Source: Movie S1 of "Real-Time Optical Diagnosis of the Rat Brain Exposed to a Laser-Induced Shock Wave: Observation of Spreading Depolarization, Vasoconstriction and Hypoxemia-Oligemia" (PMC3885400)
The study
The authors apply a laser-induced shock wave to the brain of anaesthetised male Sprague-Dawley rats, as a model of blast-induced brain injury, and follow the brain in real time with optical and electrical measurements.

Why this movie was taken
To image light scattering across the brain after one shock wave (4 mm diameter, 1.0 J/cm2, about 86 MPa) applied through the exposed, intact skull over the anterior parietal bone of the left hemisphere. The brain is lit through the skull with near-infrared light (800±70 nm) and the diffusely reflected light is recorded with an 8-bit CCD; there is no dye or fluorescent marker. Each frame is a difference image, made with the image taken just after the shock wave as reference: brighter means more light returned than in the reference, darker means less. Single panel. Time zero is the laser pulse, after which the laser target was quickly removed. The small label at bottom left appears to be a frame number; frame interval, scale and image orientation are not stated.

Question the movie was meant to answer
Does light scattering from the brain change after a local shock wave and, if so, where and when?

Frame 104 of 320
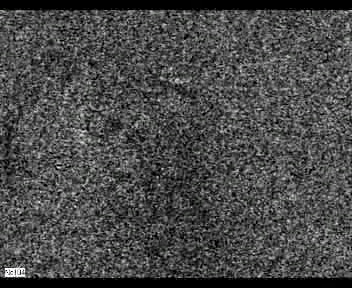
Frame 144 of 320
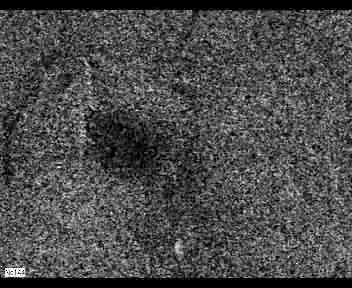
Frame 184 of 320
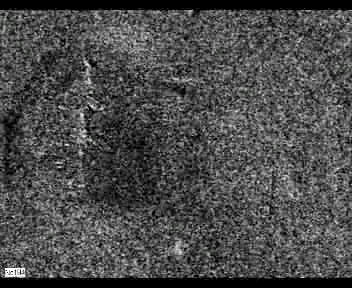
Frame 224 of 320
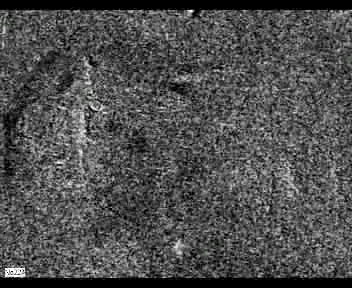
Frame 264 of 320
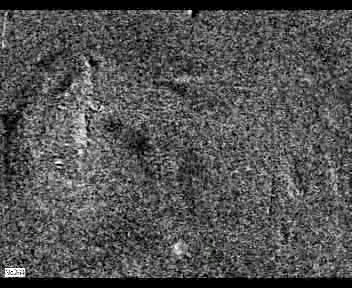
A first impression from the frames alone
The arms differ in sign: strong darkening with a weak crest on one side, strong crest with weak darkening on the other. Frames: the dark arm advances as a deep patch (144-201) with a modest bright crest only later (about 200-224). On the opposite flank a conspicuous crest builds at about 165-201, followed by faint darkening at about 224-247. Established: the vascular response to spreading depolarisation ranges from hyperaemia to constriction, depending on region and tissue state. Inference: one depolarisation may be meeting different vascular responses on the two sides, perhaps because the shock impaired dilation, or because artery territory or skull thickness differs.

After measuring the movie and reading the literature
Bright phase strong forward, dark phase strong backward
After a shock wave to a rat's brain, the spreading wave brightens strongly as it runs forward and darkens strongly as it runs backward, but both phases occur on both sides, so the two arms differ in balance and not simply in sign; the cause was not tested.

The test that would settle the first reader's explanation, blood flow on each arm, does not exist for this movie, and division by raw light could not be run. What follows is about the optical pattern only.

A shock to the left parietal skull starts a spreading depolarisation. The first reader saw one dark arm and one bright arm. A real asymmetry is there. In rings at equal distance, the posterior arm is far darker near the impact (45-65 px: -41 vs -17) and the anterior arm far brighter away from it (85-105 px: +30 vs +6). Crest exceeds trough at 10 of 24 anterior and 2 of 28 posterior positions.

But this is not simply opposite sign. A crest followed by a trough, both beyond the right-hemisphere null, appears on both arms: 11 of 24 anterior and 12 of 28 posterior positions, and the kymograph shows bright then dark bands moving both ways. Under half the positions pass, and one region contradicts the simple picture: 0 of 14 posterior medial positions have a crest. That strip overlaps a slow midline darkening that began before the wave arrived there. The impact core is also dark only. Display gain is not the cause.

Movie S2, with the wave rising from the back, has both phases on both sides (35 of 52 left, 34 of 52 right, lenient thresholds) and again its largest lateral crest at the left front (+40, against +41 in S1). The right side is dark-dominated, so frontal position alone does not explain the crest. These are two recordings, not a population.

The vascular explanation was inferred from a sign difference that is not uniform. In other rats, behind the impact, the near-infrared minimum falls while haemoglobin is raised (Fig. 3), and Fig. 8 shows no clear loss of scattering amplitude then. Extra blood absorption fits the dark phase better than constriction (inference); swelling is less well supported than I first wrote. Fig. 7 shows the same oxygenation sequence at 3 of 3 posterior sites. Nothing comparable was recorded anteriorly, so an arm-specific vascular response is unlikely, not excluded.

Bone and sutures, impact damage and slow baseline changes remain open as causes of the unequal balance.

The paper already reports bright then dark, forward and backward, and Fig. 5A shows the unequal patches. Tissue-dependent vascular responses and non-uniform waves are known. What is left is the amplitude balance in one rat: modest, and in need of normalised reflectance, flow and DC potential on each arm.

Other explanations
These can act together, so the figures do not sum to one.
1. Opposite vascular responses on the two arms (first reader): about 10%. For: magnitude asymmetry is real (rings); posterior medial strip is dark only. Against: both phases on both arms; Fig. 3. In Fig. 7, 3 of 3 posterior sites go from raised to lowered oxygenation (frontal impact, different rats): no sign switch there, but no anterior site. Decisive flow test missing.
2. Skull bone, sutures or uneven light: about 35% as a contributor. For: strong front crests lie around or anterior to the coronal suture (by eye). Against: a common scale factor cannot raise the crest while the trough stays at about -19. The front looks dimmer in the photographs (by eye), which would enlarge it on normalising. Not computed.
3. Impact injury deepens the dark phase and weakens the crest nearby: about 35% as a contributor. For: dark-only core; crests recover far out. Against: arms differ at equal distance.
4. Slow baseline changes overlapping the wave: about 40% as a contributor. For: a midline band darkens from about frame 92 and overlaps the crest-free posterior medial columns; at y 196 the mean is already +11 in frames 96-140 and +27 at the end. Against: crests and troughs still move outward in the kymograph.
5. Display gain or noise for the whole asymmetry: under 5%.

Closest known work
Nearest: PMC3885400 (source, opened). Same: the wave, both directions, bright then dark. Left over: the amplitude balance by arm and distance, in one rat.
PMC9903222 (opened, passages): healthy tissue gives hyperperfusion, disturbed tissue gives inverse hypoperfusion. Differs: flow measured, no shock injury, no two arms of one wave.
PMC7393358 (opened, passages): depolarisations spread non-uniformly in mouse cortex and pixels are normalised to baseline to limit regional bias. Differs: speckle flow and direction, not bright/dark balance.
PMC3430631 (opened, passages): optical sign depends on preparation and wavelength. Differs: hypoxic slices.
PMC3981825 (opened): label corrections.
PMC9259535 (not opened; opening seen in search): transient hypoperfusion with depolarisation in ischaemic rat cortex.

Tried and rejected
Uniform opposite sign: rejected by kymograph, ROIs (22) and null-tested grid (33). My own earlier claim of simple equality at matched distance: narrowed, since posterior troughs are much deeper at 45-85 px and only converge beyond about 85 px (33). Display-gain artefact: rejected by frozen-noise regression (12). Noise variance as a stand-in for raw light: map too flat to use (7). Normalising by the raw photograph: not possible in the sandbox (33). First amplitude maps returned nothing (16), rerun (22). First reference included black frame 70, replaced. S2 null uses only 12 ROIs near the left and right frame edges and its largest trough is -11.2, beyond the -6 threshold used (33), so S2 counts are lenient.

